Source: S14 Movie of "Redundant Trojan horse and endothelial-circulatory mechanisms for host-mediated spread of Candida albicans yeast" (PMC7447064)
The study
The authors inject C. albicans into the yolk sac of transparent zebrafish larvae and image the living, anaesthetised fish, testing what phagocytes, blood flow and the vessel lining do in the spread of yeast from this local infection.

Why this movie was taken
It belongs to experiments comparing larvae with intact blood flow and larvae whose heartbeat was blocked with terfenadine. This fish is a vehicle (DMSO) control with intact flow; time-lapse was used to add time resolution to tissue sections. Endothelial cells express fli1:EGFP, shown in red (pseudocolour); the yeast are the yeast-locked strain NRG1OEX-iRFP, shown in green. Confocal time-lapse at about 32 h post infection, single panel. It is a very small crop (36 x 30 pixels, 101 frames) of a longer recording that appears to be the next movie. Frame interval is not stated; there is no clock or scale bar in the frames shown.

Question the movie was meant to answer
How do yeast and the neighbouring endothelial layer behave relative to each other over time when blood is flowing?

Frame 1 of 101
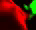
Endothelial cells, reported by fli1:EGFP, form the thin living wall between flowing blood and the tissue around the yolk, where *C. albicans* was injected about 36 h earlier (the wider recording began near 32 h and had run 4.3 h). The NRG1OEX strain is held in the yeast form, so it buds instead of growing the hyphae that invade host cells efficiently (PMC5072684). To spread, such yeast must probably cross this lining on their own or inside phagocytes, and the blood could then carry them away. In this vehicle-treated fish the heart still pumps, so the endothelium should feel normal shear and pulsation; the movie asks how yeast and lining behave toward each other under those conditions.

At the start, the endothelium is a continuous oblique band with no obvious gap at this resolution. The wider view places it along the front of the infection, facing the yeast bulk; behind it lies an fli1:EGFP-positive sheet with rounded cell bodies, so the far side is probably vascular, perhaps a vein over the front of the yolk. The dense yeast mass beside the lining is one of many rounded, cell-sized packets at the edge of that bulk, as yeast packed into a phagocyte would look. Between them sits a small elongated yeast signal, perhaps one cell or a budding pair. Fainter yeast signal comes close to the endothelial edge, but overlap in depth could mimic contact. Phagocytes are unlabelled, and crossing is not shown.

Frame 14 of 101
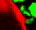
The yeast beside the lining are being rearranged while the endothelium stays in place. The small elongated yeast first tilts and then shifts along the lining, ending as a curved pair-like shape. By frame 10 a second, rounder signal lies between it and the endothelium, and more yeast enter along the vessel edge behind it. The large mass and the lining drift only slightly and together, so fish movement cannot explain all of this.

Yeast-locked cells cannot crawl, so something is probably moving them: an unlabelled phagocyte carrying them as cargo, or fluid and tissue motion pushing free cells. Budding could add cells, but it would not easily account for a full-sized newcomer and a group coming in from outside the field. Signal arriving from another depth remains possible.

Yeast and fli1:EGFP signals overlap briefly at the endothelial edge at frame 10, then separate. This could be passing contact or blur, and the lining remains continuous, with no yeast seen crossing.

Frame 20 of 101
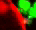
A large, compact group of yeast now advances into the space between the lining and the original mass. It hardly enters until about frame 17, then moves in over the next three frames, roughly its own width in about 4 min, and by frame 20 it lies against the mass. The wider recording shows it as a single oval, cell-sized body that keeps its outline and moves separately from its neighbours. Budding cannot explain this, and a yeast-laden phagocyte crawling along the lining fits best; in sister larvae with labelled phagocytes, neutrophils and macrophages do carry yeast. A cohesive clump pushed by tissue motion is less likely but not excluded.

Before it arrives, the curved yeast pair shifts toward the mass and fades, and the rounder signal beside the lining also dims. They probably left the focal plane or joined larger groups; killing is possible but not shown.

Farther along the lining, fli1:EGFP signal overlaps the faint yeast at frames 18–19. This may be a small endothelial protrusion or yeast pressed against the wall, but blur could mimic it; the sudden pale change there at frame 20 is an encoding effect and adds nothing. The lining stays continuous, with no crossing visible.

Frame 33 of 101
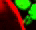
The large yeast group meets the lining, then pulls back without crossing. It keeps advancing to frame 22, when its flank overlaps the fli1:EGFP edge. By frame 24, less than 3 min later, it has withdrawn and rounded up, and it then holds that compact shape with a thin gap from the endothelium. By frames 31–33 it has also separated from the original mass. A fast advance, brief contact and rounding by one discrete body would suit a yeast-filled phagocyte touching the wall and then contracting. Without a phagocyte marker, a clump rocked by tissue motion remains possible.

The fainter yeast farther along the lining stay in place. Their overlap with fli1:EGFP cannot be followed from frame 20 to 30, because image encoding distorts that patch, but at frames 31–33 only a small endothelial bump touches them, so no growing protrusion is shown. By frame 33 they form a dim patch with a dark centre, perhaps a few cells or signal around a phagocyte vacuole. The endothelium drifts slightly away from the yeast but stays continuous.

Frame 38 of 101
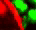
The small yeast beside the lining separate while the larger groups change shape more slowly. The dim patch with a dark centre resolves by frame 34 into two small spots that move apart along the endothelium, so a few separate cells or fragments now fit better than one vacuole-like ring. At frames 34–36 a short fli1:EGFP bump reaches between them, then fades. It could be a brief endothelial protrusion, but blur could also make it.

From frame 34 the large group gains a dim notch that reaches its lining-facing side by frame 37, while the original mass puts out a small knob. Yeast shifting inside a phagocyte, or within a loose clump, could do both, and the knob might be a budding yeast.

At frame 38 the group suddenly looks lobed, the mass rounder and lower, and the endothelium broader, with stronger fli1:EGFP behind it. The fish as a whole does not move, since trunk vessels in the wider recording keep their place, so this is probably a local change in the depth of the tissue around the lining, and weak evidence for cell behaviour. No yeast is seen crossing.

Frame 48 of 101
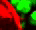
A rounded fli1:EGFP-positive body behind the endothelium comes more fully into view and appears to join the lining. By frame 45 a bridge connects the two, and by frame 48 they form a broad sheet. The wider recording shows this body at nearly the same place and size since before frame 1, so it is probably the thick part of an endothelial cell just outside this field, not newly built structure; the lining drawing back onto it and a change in depth could make the bridge. No break opens in the lining.

Meanwhile the large yeast group widens and arches around a dim notch. A neighbouring yeast cluster then moves down beside it along the lining, so that by frame 48 two lobes are joined by weaker signal. The original mass retreats, reopening the gap. Opposite movements argue against drift alone and would suit separate yeast-laden phagocytes meeting, but none is labelled.

Farther along, a small yeast signal overlaps the endothelial edge from frame 45 to 48, longer than before. This could be adhesion, or overlap in depth; crossing is not shown.

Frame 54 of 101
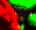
Two yeast clusters merge against the endothelium, then draw back without crossing. The large group and the neighbour that joined it close around a brief dark gap at frame 50, and their flank overlaps the fli1:EGFP edge at frames 49–52. Over frames 52–54 they flatten into a broad front and pull back along the lining, leaving a clear space. This second touch-and-retreat lasts only a few minutes and suits yeast-filled phagocytes meeting and changing shape, though loose clumps pushed by tissue or passing through focus could look similar. The original mass shifts toward the lining meanwhile, so drift alone is unlikely.

Farther along, the small yeast brighten from frame 50 and stay against the endothelium while the large group leaves, making lasting adhesion more plausible. By frames 53–54 this yeast signal has gained a shoulder that reaches into the fli1:EGFP band, while the band broadens there, mostly on its far side. The endothelium may be wrapping or adjoining a yeast at this spot, or the two may overlap in depth; uptake and crossing are not shown. The sheet behind the lining becomes patchier.

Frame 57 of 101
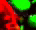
The merged yeast group rounds up again instead of continuing along the lining. Its broad front contracts into a smooth, convex edge over frames 55–56, mostly by pulling in its flanks, so the space beside the endothelium widens even as its tip advances slightly. By frame 57 a dark gap separates it from another yeast signal behind, perhaps a second cluster or part of the same one. This repeated spreading and rounding fits a yeast-packed phagocyte contracting, but a clump rotating or shifting in depth could look similar.

The small yeast farther along stay beside the endothelium, favouring adhesion or confinement there. The shoulder within the lining now becomes a second, weaker yeast signal, set apart from the outer one by a dimmer gap. One yeast may be separating from a pair or cluster and moving inward; it could lie over, under or inside an endothelial cell, and uptake is not shown.

Behind the lining, fli1:EGFP signal is redistributed around dark pockets, probably through local reshaping or a small change in depth. The yeast-facing edge remains continuous.

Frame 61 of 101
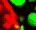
The inner yeast now separates clearly from the outer one and moves deeper into the endothelial band. By frame 61 its brightest part sits within the fli1:EGFP signal, and a weaker part reaches the side away from the other yeast, while the outer yeast keeps its place and brightness. Because the inner signal emerged from the outer one and then moved away from it, blur is a poor explanation, and a separate yeast simply coming into focus is less likely than movement. It may be inside an endothelial cell or sliding over or under it. In culture, brain endothelial cells can take up *C. albicans* yeast as well as hyphae (PMC3188548), but depth is not resolved here.

The large yeast group withdraws along the lining, slowly at first and faster over frames 59–61, keeping its rounded front. The original mass instead edges toward the lining, so the two still move independently, as separate phagocytes or clumps might.

Behind the lining, fli1:EGFP signal shifts along the vessel toward the overlapping yeast, leaving a thinner but unbroken band beside the large group. The endothelium may be reshaping there, or the vessel wall may be tilting in depth.

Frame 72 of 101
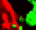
The inner yeast completes its shift to the far side of the endothelial line. Until frame 68 its signal mixes with fli1:EGFP, but by frames 70–72 part of it stands clear of the endothelial signal, bordering a dark space between the lining and a second fli1:EGFP strand. The lining beside it holds its place over these roughly 14 min, so drift does not explain the shift. The yeast could be passing through or leaving an endothelial cell, sliding over or beneath it, or being carried by a phagocyte. The dark space is not proven to be vessel lumen, and the wall could still tilt in depth.

The outer yeast moves toward the endothelial edge and meets it from about frame 67, as expected for adhesion.

The large group retreats out of view by frame 68. The original mass advances modestly toward the lining, and yeast arriving behind it form a continuous arm by frame 72, possibly clustered phagocytes or a merging clump. The yeast-facing endothelium thins but remains unbroken.

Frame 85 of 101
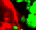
The yeast on the lining's far side now moves with the endothelium and goes no farther. Its signal stays compact, and a thin fli1:EGFP line runs between it and the small yeast outside. All three shift in nearly the same direction, as the outer yeast fades at the field edge. This suggests both yeasts are held against or within the wall, or that the tissue is drifting, and not active passage. The separation supports a far-side position, but cannot distinguish the lumen from another depth.

The second fli1:EGFP strand breaks up unevenly from frame 76. Its upper part fades by frame 83, leaving one small spot at frame 85, while its lower part, level with the far-side yeast, stays bright and gathers into a compact body. Endothelial reshaping is possible, as is part of the wall leaving focus. The lining beside the yeast loses about a third of its fli1:EGFP signal while the stretch farther back keeps its own, so it is locally thinning or leaving the focal plane, not bleaching; no clear gap opens.

The original mass merges broadly with its arm, while small yeast clusters appear behind it from frame 79 and near the lining by frame 83. Phagocytes could be gathering them, or a loose clump rearranging.

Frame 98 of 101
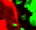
The far-side yeast stays held beside the endothelium, now with less fli1:EGFP signal around it. The bright endothelial body that reached toward it draws back by frame 91 and remains at a distance, leaving a weakly labelled space. The thin line toward the outer yeast persists but keeps fading, to about half its frame 72 signal or less, so an intact wall is harder to vouch for at this spot. The outer yeast reappears by frames 96–98 as both shift back slightly, so its earlier fading was mostly movement out of view. A free yeast in flowing blood should be swept away between frames 78 s apart, so this one is probably attached, enclosed in a cell or outside the lumen.

The original mass reshapes late. It hardly moves until frame 94, then its lower lobe pulls away from the lining while its upper arm advances. These opposite movements again suit phagocytes or a rearranging clump better than drift. The dim yeast between mass and lining stays put, so it may be anchored there.

Farther back, yeast meet the endothelial edge at frame 94, and mixed signal appears within the lining from frame 97. This may be new contact or overlap in depth; no crossing is seen.

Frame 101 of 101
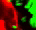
The yeast and endothelium mostly shift together along the vessel. The far-side yeast, the lining beside it and the dim yeast in the gap move by similar amounts, while the outer yeast leaves view by frame 101; trunk vessels in the wider recording stay still, so this is a local movement of the vessel region. The far-side yeast still keeps its place against the wall, consistent with attachment or enclosure. The lining remains a clear line farther back but is barely brighter than its surroundings beside this yeast, through thinning or loss of focus.

Only the original mass clearly rearranges. Its upper arm opens a cleft at frame 99, and by frame 101 the separated lobe is denser and joined to yeast behind it. Phagocytes repacking their cargo or a loosening clump could do this. The mixed signal farther back persists in the lining, so it is more than flicker, but overlap in depth remains possible.

Across these 130 min, large yeast groups repeatedly meet the endothelium and withdraw, while one small yeast passes from its outer face to its far side in this view. Whether that yeast truly crossed in depth is unresolved, and no release into blood is seen.

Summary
Endothelial cells line the vessels near the infected yolk. Yeast-locked *C. albicans* cannot make invasive hyphae, so to spread they must cross this lining themselves, be taken up by it, or be carried by phagocytes. The wider recording of this fish dates these frames to about 36–38.5 h post infection, 78 s apart. Most yeast sit on one side of a fli1:EGFP band, in rounded, cell-sized packets at the edge of the infection. One packet enters in about 4 min by frame 20, touches the lining at frame 22 and withdraws. It merges with a neighbour, touches again at frames 49–52, and is gone by frame 68. The packets move independently, probably as yeast-laden phagocytes, although none is labelled.

Farther along, a small yeast signal sits on the lining's outer face at frames 45–50. It becomes two by frames 54–57; the inner one passes through the fli1:EGFP band and lies on its far side by frames 72–76, about 30 min after the split began, while the outer one stays outside. It remains there to frame 101, moving with the wall. A rounded fli1:EGFP body behind the lining was present throughout, while a strand near the far-side yeast appears and partly fades.

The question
The movie answers this partly. The endothelium persists while large yeast groups touch it and withdraw within minutes (frames 20–24, 49–54). One small yeast instead moves from the outer face (frame 54) into the band (frame 61) and to its far side (frame 72), while the lining beside it holds its place, and it is still against the wall at frame 101. This would fit endothelial uptake or passage, but a yeast sliding over or under the wall would look much the same. Depth, the position of the lumen and release into blood are not shown. The lining beside this yeast loses about half its signal by the end, so its integrity there is uncertain. Flow itself is not visible, and without the terfenadine-treated larvae its effect cannot be judged.

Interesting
1. The yeast that splits from an outer neighbour and shifts to the lining's far side (frames 54–76, held to 101) may have been taken up by an endothelial cell. Cultured brain endothelial cells can take up yeast as well as hyphae (PMC3188548), though hyphae invade far more efficiently (PMC5072684). Confidence is moderate that it moved, low that it crossed. Fast z-stacks with an endothelial membrane marker and a lumen dye could distinguish uptake, crossing and overlap in depth.

2. The large packets repeatedly spread, touch the lining and round up (frames 20–24 and 49–57) while their neighbours move differently. Phagocytes may be probing the wall with their cargo; labelled phagocytes in sister larvae do carry yeast. Confidence is high that the packets move independently, moderate that phagocytes are responsible. Macrophage and neutrophil reporters in the same fish, followed by depletion of each cell type, would test this.

3. The lining loses fli1:EGFP signal beside the far-side yeast (frames 72–101) while the stretch farther back keeps most of its own, and the strand behind it thins to one bright body that persists. Endothelial cells may be remodelling near yeast. Confidence is low, because focus changes could explain it. Volumetric imaging with an endothelial actin reporter, comparing infected and uninfected regions with and without flow, would help.

